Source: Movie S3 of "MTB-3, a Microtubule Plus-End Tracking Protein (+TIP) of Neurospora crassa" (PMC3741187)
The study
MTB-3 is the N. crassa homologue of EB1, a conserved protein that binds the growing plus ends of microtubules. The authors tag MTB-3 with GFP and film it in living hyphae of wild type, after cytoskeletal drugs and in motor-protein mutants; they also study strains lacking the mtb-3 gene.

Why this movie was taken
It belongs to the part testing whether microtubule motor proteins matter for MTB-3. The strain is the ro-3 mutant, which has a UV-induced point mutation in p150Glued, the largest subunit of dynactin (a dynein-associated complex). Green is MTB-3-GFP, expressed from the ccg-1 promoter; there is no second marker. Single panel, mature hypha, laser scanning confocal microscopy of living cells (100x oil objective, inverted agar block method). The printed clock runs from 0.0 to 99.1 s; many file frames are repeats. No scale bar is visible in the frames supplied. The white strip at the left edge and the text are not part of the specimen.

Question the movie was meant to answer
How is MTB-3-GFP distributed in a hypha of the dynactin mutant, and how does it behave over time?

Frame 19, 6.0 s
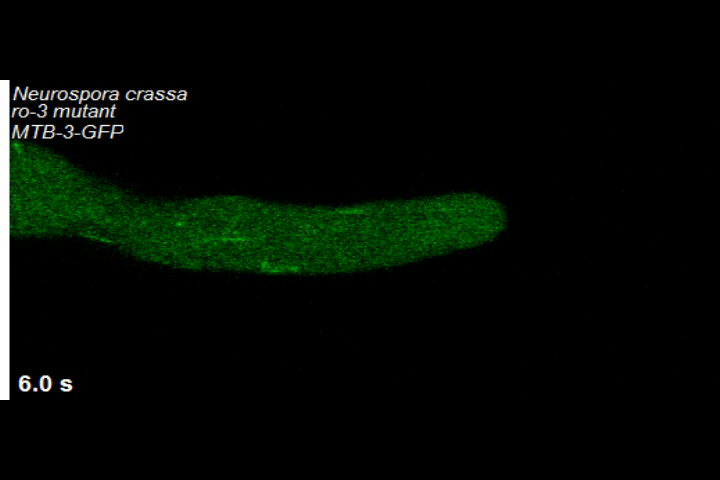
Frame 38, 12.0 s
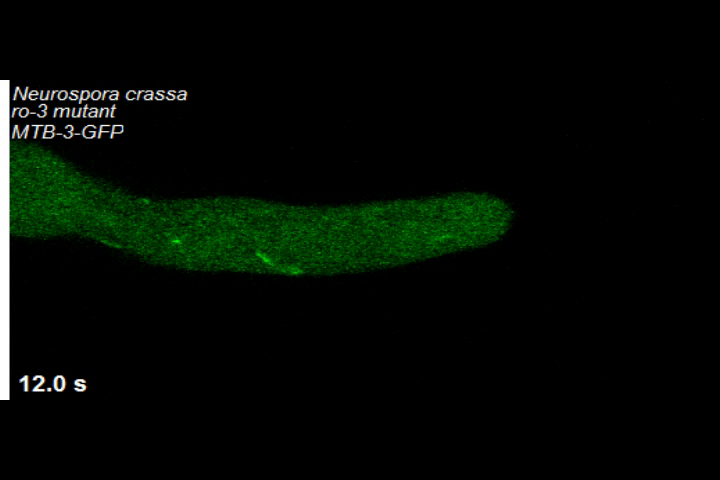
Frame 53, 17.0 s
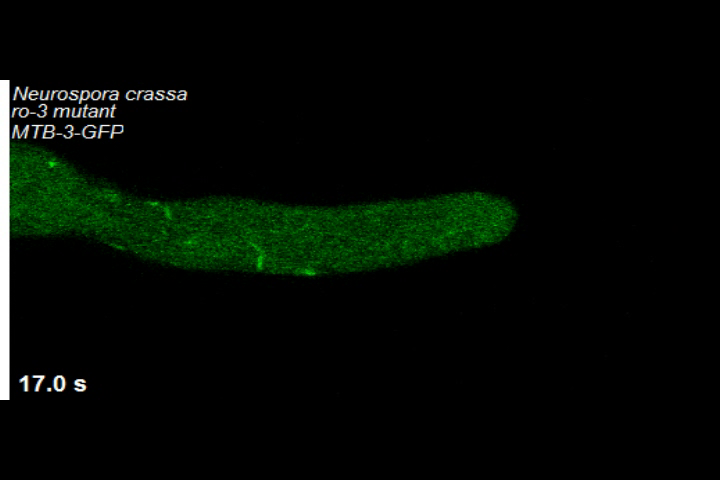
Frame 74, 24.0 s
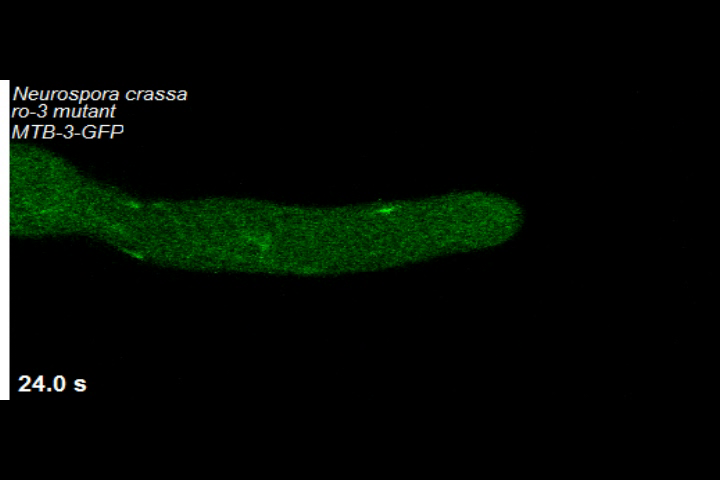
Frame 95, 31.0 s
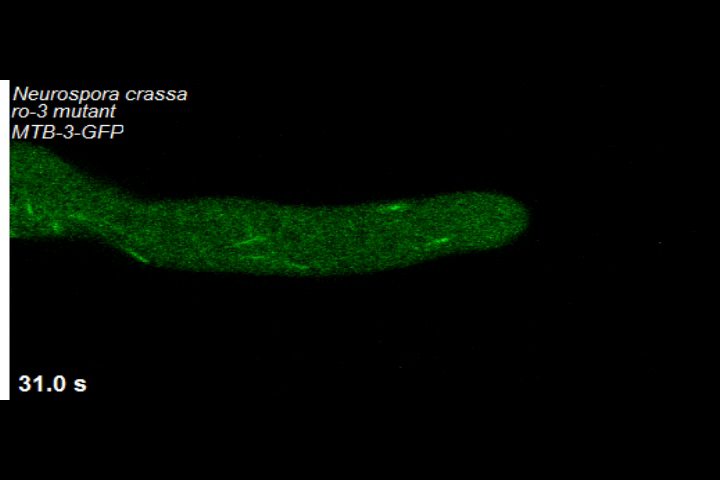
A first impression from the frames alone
A lasting MTB-3 hub stays nearly fixed in the hypha while the tip grows away. Seen: in almost every sampled frame from about 6 s to the end, oblique, crossing, forked or peaked labelled figures occupy nearly the same stretch of hypha. Individual streaks come and go, yet the site shifts forward far less than the apex, which gains about 1.3 hyphal widths. The cytoplasm just ahead usually has few structures. The notes treat these figures as separate events. Inference: a fixed organelle, a nucleus with its spindle pole body, a cortical anchor or a stable microtubule overlap could hold microtubules there. If dynactin normally keeps such a site moving with the tip, it might be left behind in ro-3. A stretch that simply lies flatter in the focal plane could also look like a hub.

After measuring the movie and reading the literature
Stalled microtubule-tip streaks, not a proven hub
In the one dynactin-mutant fungal hypha filmed, two slow, long-lasting streaks of the microtubule-tip protein MTB-3 share one stretch of the cell, and this is no more clustering than chance placement of such streaks would give.

No test of cause is possible here: the movie has one ro-3 hypha, one optical plane and no second marker. Everything below concerns that hypha.

Behind the growing tip, one stretch about a hyphal width long holds MTB-3 signal in 94% of frames after 6 s, drifting at 0.14 px/s while the apex moves at 0.83 px/s. The stage does not drift. The first reader's description is thus largely right, but the stretch starts nearer three than four widths behind the apex, and more basal windows are equally full (94-98%). Subsampled density profiles do not separate 'fixed in the cell' from 'following the tip' (1.93 vs 1.83; 2.86 vs 3.02).

The hub inference came out against. The site is a relay of unlike figures: an L/Y pair from the lower cortex, oblique streaks, then one streak staying within about 25 px from 45 s to about 90 s, slipping back and then forward. Shuffling whole tracks along the hypha produces a window this full in 27-29% of trials, and the densest window has 8 tracks where 10 are expected; a planted hub is detected. The shuffle is blind to a hub made of one long streak, and 2 of the 3 slow tracks lasting 15 s or more do lie in the zone, so a local junction remains possible.

What is seen is slowness: 8 of 38 tracks move below 0.5 px/s, 6 of them outside the zone. After 5 s, 24% of ro-3 signal overlaps itself (chance 1%) against 7% in wild type at 4.7 s (chance 5%). This compares one hypha per strain with unlike sampling and comet density. Without the zone, ro-3 falls to 16%; by 28 s overlap is near chance; and a second persistence score did not favour ro-3 (0.0039 vs 0.0101 of area). Delta-kin-1 was too short to rank, but it also has crossing figures, so they are not a dynactin signature.

Wild type shows no discrete site (peak/median 1.08 in the cell frame, 1.49 in the tip frame), although its dense comets could hide one. There is no support for a site that dynactin normally carries forward.

The source paper already reports slower, longer, fewer, blotchy comets in ro-3, evenly distributed; its Fig. 4D shows no hub. It shows lasting spindles in ro-3, but no dark nucleus or lasting two-spot form is seen here, weak evidence against a spindle. What remains new is only the duration of one near-stationary streak. A paused end, bundle or overlap is inference. Interest is low unless it repeats with tubulin and nuclear markers.

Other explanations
(1) Real local anchor or microtubule junction (about 12%). For: Y, V and crossing figures recur and streaks meet there; 2 of 3 slow long tracks lie there. Against: no excess of tracks (8 vs 10 expected); figures wander over y=232-253; crossing figures also in delta-kin-1 (Fig. 4E), so not peculiar to dynactin loss. 
(2) Focus geometry, a stretch lying flat in the optical plane (about 8%). Untested without z. The empty stretch ahead has similar width. 
(3) Spindle, nucleus or SPB (about 5%). For: bar-like MTB-3 spindles last minutes in ro-3 (Fig. 3M-Q); comets gather around WT nuclei. Against: no dark disc around the streak (63 vs 58-60 nearby), and no lasting two-spot form. Nuclei are poorly visible anywhere in this movie, so this is weak evidence. 
(4) Septum: no cross-wall or pore spot seen by eye; no membrane marker, untested. 
(5) A site left behind because dynactin fails to carry it: no support. WT S1 shows no comparable discrete site: axial profile peak/median 1.08 in the cell frame and 1.49 in the tip frame, but WT has many more comets, which would hide a weak site.

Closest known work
Nearest: PMC3741187 (opened), same strain and movie. Same: slower, longer, blotchy, sparse MTB-3 comets in ro-3. Left over: duration and location of individual near-stationary streaks, in one hypha. PMC5133687 (opened, passages): review; fast N. crassa MT polymerisation depends on motors, LIS1-1 localisation on dynein/dynactin; no fixed hub. PMC3712912 (opened, passages): p150Glued depletion raises catastrophe in neurons, no effect in COS7; a different outcome. PMC10823093 (opened, passages): SPB as main fungal MTOC; no ro-3 imaging. PMC6200392 (not opened, abstract opening only): antiparallel microtubules stall when end-tags collide in vitro; an analogy only.

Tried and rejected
First kymograph contaminated by caption text; redone masked. First WT overlap inflated by caption text (0.46); redone on x>170. Stage drift rejected. Nuclear shadow sought, none convincing. Delta-kin-1 overlap is 0.50 at 1.4 s, 0.10 at 4.2 s, then at or below chance (0.007 at 5.6 s, 0.024 at 7 s), so an 'intermediate' ranking is not claimed. A local-persistence score did not separate strains: the area with >70% occupancy over about 20 s was 0.0039 in ro-3 and 0.0101 in WT, against my reading, though WT comets are denser and windows hold only 4 frames. Tip- versus cell-frame test on subsampled data undecided. TIRF S2 inverted, unusable in this detector. No scale in the movie, so no microns.

